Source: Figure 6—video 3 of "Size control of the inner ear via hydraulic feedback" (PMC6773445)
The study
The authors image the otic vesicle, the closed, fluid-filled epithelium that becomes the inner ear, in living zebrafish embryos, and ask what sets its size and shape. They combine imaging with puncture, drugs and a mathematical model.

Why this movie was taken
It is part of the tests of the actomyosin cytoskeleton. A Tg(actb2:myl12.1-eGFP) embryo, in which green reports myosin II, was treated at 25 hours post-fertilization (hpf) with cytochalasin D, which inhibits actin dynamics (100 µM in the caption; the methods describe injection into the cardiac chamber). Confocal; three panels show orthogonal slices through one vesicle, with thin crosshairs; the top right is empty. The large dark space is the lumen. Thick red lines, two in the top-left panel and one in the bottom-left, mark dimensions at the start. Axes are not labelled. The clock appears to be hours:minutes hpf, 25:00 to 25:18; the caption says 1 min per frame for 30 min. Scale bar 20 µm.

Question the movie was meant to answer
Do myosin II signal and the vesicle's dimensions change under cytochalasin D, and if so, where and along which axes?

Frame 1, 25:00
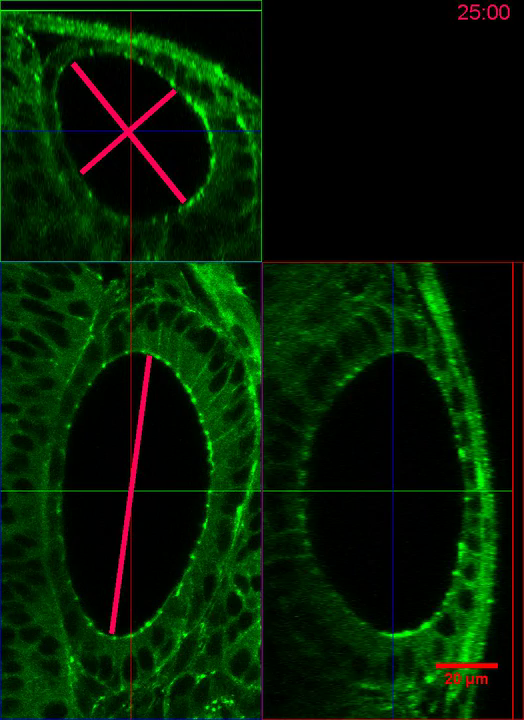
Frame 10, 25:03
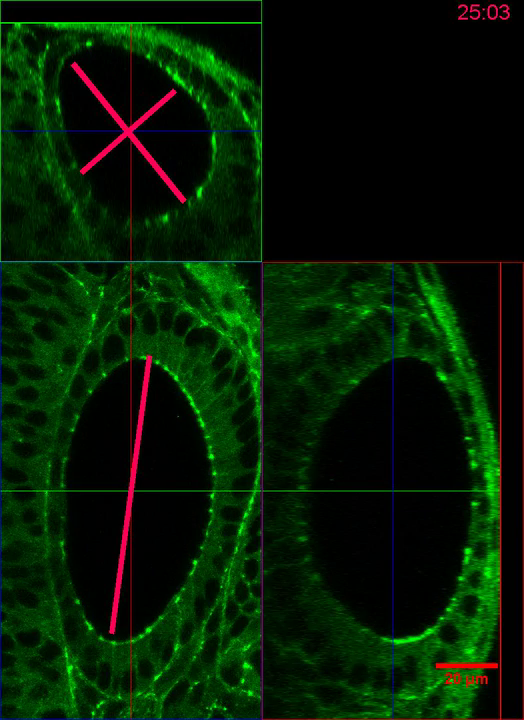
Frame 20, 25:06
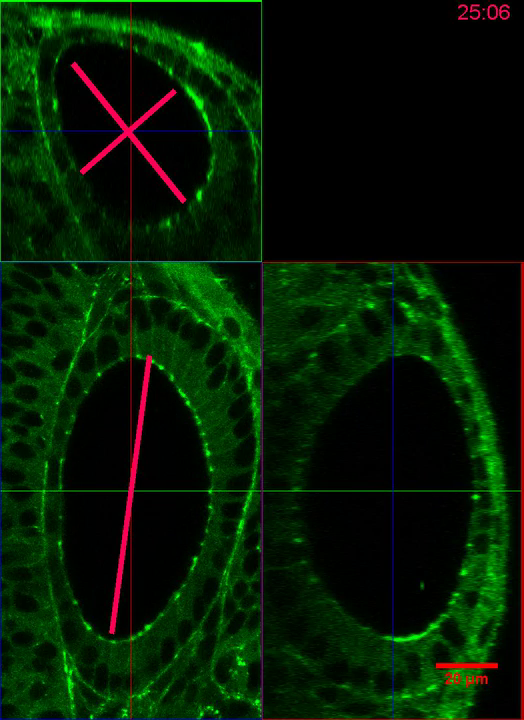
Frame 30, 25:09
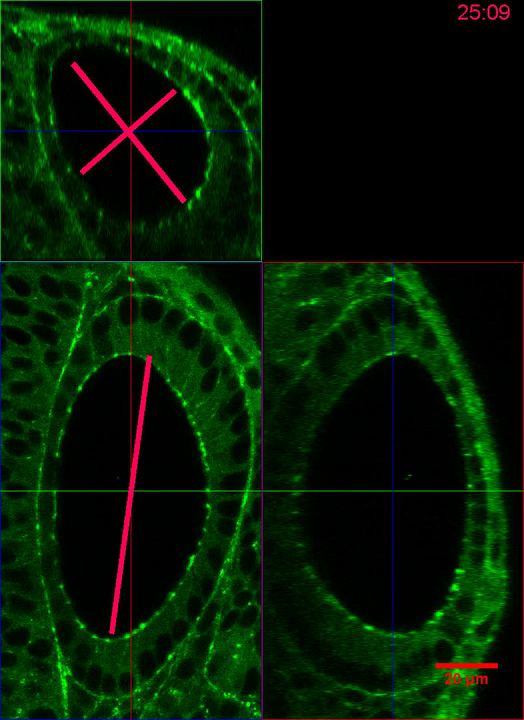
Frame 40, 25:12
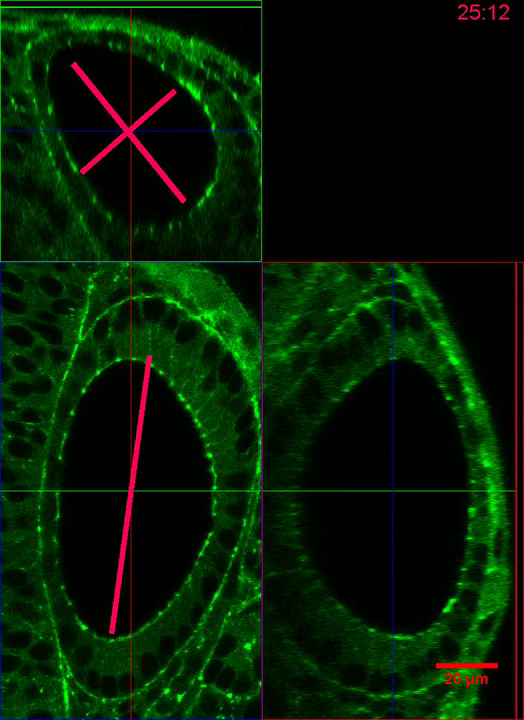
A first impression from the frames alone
Nearly all the growth lies along imaging depth, while the frontal lumen section hardly changes. Seen: in the frontal slice the lumen keeps nearly the same width and is slightly shorter, so its section is almost constant. In the sagittal slice the superficial-to-deep width grows by roughly a third. Inference: the dorsal-ventral direction probably coincides largely with optical depth here, so a real directional response and embryo movement during a stack would look alike. Earlier notes argued against movement because nuclei are not stretched, but the few nuclei readable at the end wall at 25:18 look rounder and possibly wider in depth than at 25:09, which weakens that argument for the last step.

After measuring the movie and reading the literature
Drug-treated ear deepens obliquely; last step unresolved
In one fish embryo given an actin-blocking drug, the ear's fluid space lengthens mainly along an oblique top-to-bottom axis that leans toward the microscope's viewing direction, a direction the paper already reports; stretching straight along the viewing direction does not fit, but oblique movement during the last scan has not been ruled out.

Unsettled first: raw stacks and an embryo mounted at a right angle were not available, so oblique movement during a scan is not excluded, and one test favours it for the last step. All numbers concern one embryo at seven time points.

The ear vesicle is a fluid-filled ellipsoid between hindbrain and skin. The first reader saw its frontal section stay constant while it deepened. That holds: frontal area changes from 3018 to 2966 µm2 while sagittal depth width rises from 49.0 to 67.7 µm. But the growth is not purely along depth. In the transverse slice the lumen lengthens along its own oblique axis, 56 to 84 µm, and its total x extent rises 20%.

Depth-only stretch fails: it would turn the long axis from 37 to 16 degrees from depth, and the real one ends at 28. Rigid drift of any direction only reorders planes, so it cannot change the widest single plane; that width rose from 43.9 to 47.4 µm by 25:15 and 48.1 by 25:18. Some true widening is therefore shown, with 18% deepening by 25:15.

The last three minutes are different. Widths at matched fractional depths barely change while depth jumps, as drift would produce. Nuclei in the sagittal slice look wider in depth (1.07 against 0.82-0.91, n=14), and the ellipsoid estimate gives about 43 µm/h of influx. Against drift, myosin spots do not lengthen in depth: for that step the transverse slice gives 2.48 µm against 3.22 expected (p=0.002), the sagittal 2.72 against 3.03 (p=0.05, not decisive). Digital stretching also stretches noise, so this test is somewhat generous. The drift would also need to follow the vesicle's own slant.

The best reading is real dorsoventral enlargement projecting strongly onto depth because of dorsolateral mounting, likely for the first fifteen minutes and only moderately so for the whole gain. The cause, drug action on actin, is not tested by this movie. In the 20 hpf treated movie depth changes little by half-maximum profile, 0 of 1 repeats.

The paper already reports the direction: DV increased most, plotted for 12 embryos with AP flat. One plotted point (+0.50, +0.18, -0.04) resembles this movie (+0.49, +0.12, -0.06), probably the same embryo. The movie's clock implies faster influx than plotted even before the last step (about 8.7 against about 5 µm/h), and clock, caption and text disagree on timing. Figure 6 supplement 1 and Figure 1 do not bear on the drug. Searches found no independent otic measurement.

This is a known result with a fair technical caution about its size in one embryo.

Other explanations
Oblique drift (depth plus x) during the last stack: fits unchanged per-plane widths, wider nuclei and the implausible influx; against it, spots do not lengthen (clear in XZ, borderline in YZ) and the drift would have to follow the vesicle's own slant (centreline dx/dz 0.33 before, 0.32 after). About 35% as major contributor to the last step.
Depth-only steady drift for the whole effect: fails the tilt test and spot test; about 4%.
Sudden twitch within a stack: spares spots, but would leave a local flat segment; the width profile is stretched evenly. About 8%.
Changed z-step or display scale: texture and spots argue against; about 3%.
Embryo roll alone: cannot raise XZ area 1755 to 2893 µm2; about 3%.
Dimming of the deep wall: half-maximum profiles agree; about 3%.

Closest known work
Nearest: PMC6773445 (source, opened): same result, DV growth largest and AP flat in 12 embryos. Left as new: only the per-embryo check of depth and drift, a technical caution.
PMC10903447 (review, passages opened): isotropic pressure needs mechanical anisotropy to give non-spherical lumens; cites the source; no cytochalasin otic data in passages read.
Searches returned no independent otic cytochalasin measurement; PMC5800858 seen as abstract only.

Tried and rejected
Automatic nuclear shapes: too few at 25:18 (3 in XZ, 14 in YZ), some merged; not decisive. XZ texture at 25:03 is contaminated by the stack-edge line. XZ segmentation at 25:15 leaks at higher thresholds, so the strict one was used. Skin-edge curvature in YZ increases, but bulging and motion both predict it and the skin leaves the panel. Full stack length could not be recovered, so between-stack drift was not measured. My first draft took the tilt test as strong evidence against movement generally; the drift-invariant width test showed it excludes only depth-only movement, so the claim was narrowed.

